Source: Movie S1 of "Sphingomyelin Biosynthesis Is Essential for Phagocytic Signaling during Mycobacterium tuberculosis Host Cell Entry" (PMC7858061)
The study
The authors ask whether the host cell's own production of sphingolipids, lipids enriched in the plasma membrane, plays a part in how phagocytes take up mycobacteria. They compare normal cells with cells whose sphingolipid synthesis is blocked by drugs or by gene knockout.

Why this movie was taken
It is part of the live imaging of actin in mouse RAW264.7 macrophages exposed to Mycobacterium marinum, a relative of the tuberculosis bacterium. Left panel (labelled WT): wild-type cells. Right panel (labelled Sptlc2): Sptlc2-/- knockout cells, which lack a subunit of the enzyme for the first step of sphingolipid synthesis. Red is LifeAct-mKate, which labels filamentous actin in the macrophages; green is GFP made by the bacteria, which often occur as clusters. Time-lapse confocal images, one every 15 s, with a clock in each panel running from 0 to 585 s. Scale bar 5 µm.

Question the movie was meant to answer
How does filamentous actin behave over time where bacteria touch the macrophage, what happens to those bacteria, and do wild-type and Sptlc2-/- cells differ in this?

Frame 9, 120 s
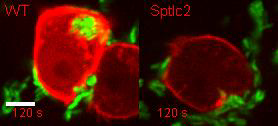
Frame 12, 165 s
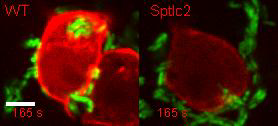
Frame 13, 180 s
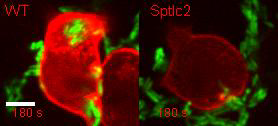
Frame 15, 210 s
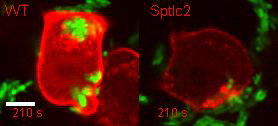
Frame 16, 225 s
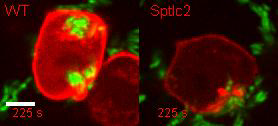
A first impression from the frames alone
Knockout actin at one contact is built, lost and rebuilt in bouts instead of resolving once. Seen: LifeAct at this contact is compact at 105-120 s, diffuse at 150-165 s, dense at 195-345 s, low at 375-390 s, refocused at 405-420 s, low again by 450 s, dense from 510 s and near-ring-shaped at 585 s. Each wild-type cup forms, and actin leaves the inner face of its cargo, within about a minute. Established: phagocytic actin normally has to be switched off for the cup to close, and cortical actin can behave as an excitable system with a refractory period. Inference: without new sphingolipid synthesis the site may keep being re-triggered because the membrane never passes the closure step that ends signalling. The defect would then lie in termination, not initiation. Focus shifts contribute at 165 s and 360-375 s. At 390 s the rods are about as sharp as at 345 s, so that loss is probably real.

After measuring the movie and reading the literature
Knockout-cell actin comes and goes at one contact
In one macrophage that cannot make new sphingolipids, actin at one site touching bacteria built up, fell and built up again instead of simply staying on, but part of one fall coincides with a focus shift, the last build-up sits on a different stretch of the bacteria, and no normal cell with a failed contact was there for comparison.

First, what could not be tested: no wild-type contact that failed to engulf was available, imaging is a single plane, and nothing marks cup closure. The cause is therefore open, and the claim covers one bacterial contact in one knockout cell.

When a macrophage swallows something, actin gathers under the particle and must then clear. The source paper reports that Sptlc2 knockout cells gather actin but in about half of events do not clear it. The first reader saw actin instead come, go and return at the movie's main knockout contact.

Measured, this is partly right. LifeAct excess is 8.6 at 120 s, 1.8 at 150 s while the cell is sharp, 33-46 at 195-345 s and 2.3 at 390 s. The deepest minimum coincides with a focus or shape change: the cortex ratio away from the contact falls from 2.0 to about 1.3 and recovers as actin 'returns' at 405-420 s. I do not count that bout, though the correlation is not significant. At equal sharpness actin still falls three to fourfold by 465 s and rises again by 510 s. The late bout lies about 2 um along the rods from the earlier actin, as more bacteria arrive. Thus two returns stand, one at nearly the same place.

One knockout zymosan contact in the second LifeAct movie also waxes and wanes, with blurred particles. Sensor movies are mixed: the Rac/Cdc42 protrusion recurs, the PIP3 signal does not. Two wild-type cups resolve, but red is saturated and one takes well over a minute.

The passages read do not describe recurrence. Fig. 3B uses this very contact but jumps from clock 285 to 585 s (image match), skipping the loss and return, while the text says actin 'remained assembled'. That qualifies one example, not their counts of 30 and 46 events.

Recurrence at stalled cups is known. Nir2/3-deficient cells, with low cup PI(4,5)P2, make repeated LifeAct rings in 32% versus 4% of events; normal Dictyostelium re-attack budded yeast. Because the source finds low PI(4,5)P2 and PIP3 at knockout cups, repeated failed attempts are a reasonable inference. A pure termination defect is not supported: actin does fall substantially, and signalling is weak during engulfment.

Verdict: a real but single-contact observation, partly confounded by focus, mechanism untested, a possible new case of a known kind. Counting bouts in 3D at failed contacts of both genotypes, with re-expression, would settle it.

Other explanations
1. Serial independent attempts on successive bacteria (about 0.35, overlaps the best reading). For: about 2 um shift, extra rods at 480-540 s. Against: the 120 and 195 s signals are at nearly the same place (x 81-84, y 96-101).
2. Focus or shape change: about 0.15 as the whole story, about 0.7 as a major part of the 375-420 s dip and return. For: ratio 1.24-1.32 at 360-390 s. Against: 150 s is in focus; matched-focus differences persist; overall correlation -0.09.
3. Spontaneous cortical bursts independent of cargo (about 0.2). For: brief arcs elsewhere on the S2 knockout edge at 45-60, 135-150, 240 s. Against: the main bout lasts about 150 s; no period or travelling shift found, though the kymograph was a weak test.
4. Generic response to failing on a large or awkward clump, in any genotype (about 0.4, compatible with the best reading). For: normal Dictyostelium re-attack budded yeast; control cells show repeats in 4%. Against: nothing here, because no failed wild-type contact was seen.
5. Actin flashes on a closed phagosome (about 0.1). For: rods lie inside the outline from about 345 s. Against: flanking actin, and two lines suggesting an open cleft at 375-390 s (by eye).

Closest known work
Nearest: PMC10399989 (opened). Nir2/3-deficient cells have low cup PI(4,5)P2 and stall at the cup stage; LifeAct rings arise repeatedly for up to 15 min, 32% vs 4% of events, read as failed closure. Same: repeated actin at stalled cups in a lipid-handling defect. Differs: genes, MEFs with an Fc receptor, beads, quantified. What is left as new: only a possible instance in Sptlc2 knockout macrophages with mycobacteria, n = 1 contact, plus 1 blurred zymosan contact.
PMC3022777 (opened): Dictyostelium on budded yeast stalls, releases and re-attacks with no lipid mutation. Differs: organism, cargo.
PMC2920849 (opened): repeated actin flashes on Cryptococcus phagosomes in macrophages. Differs: after uptake, over hours.
PMC12111861 (opened): review; actin rings in frustrated phagocytosis oscillate with a 166 s period. Differs: flat surface, normal cells.
PMC4634337 (not opened, search abstract): PI3K ends actin assembly at large-particle cups through RacGAPs.
PMC7858061 (source, opened).

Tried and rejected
Against the reading or null: edge kymograph autocorrelation decays by 45-60 s in both knockout LifeAct cells, with no period and zero angular shift at 15 s; segmentation is poor at contacts, and visible bursts were not recovered as waves, so this null is weak. Wild-type zymosan tracks mix engulfed, neighbouring and edge particles and gave 0 clean failed contacts. S7 shows a single attempt without repeat; S6 one slow rise. The 405-420 s bout was dropped because it follows focus recovery, although the correlation is not significant (p=0.22). Focus as the whole story was rejected (overall rho -0.09 and matched-focus differences). Duplicate frames and bleed-through rejected as main causes. Literature searches returned no sphingolipid paper reporting recurrence in the results seen; the search covers titles and abstracts only.

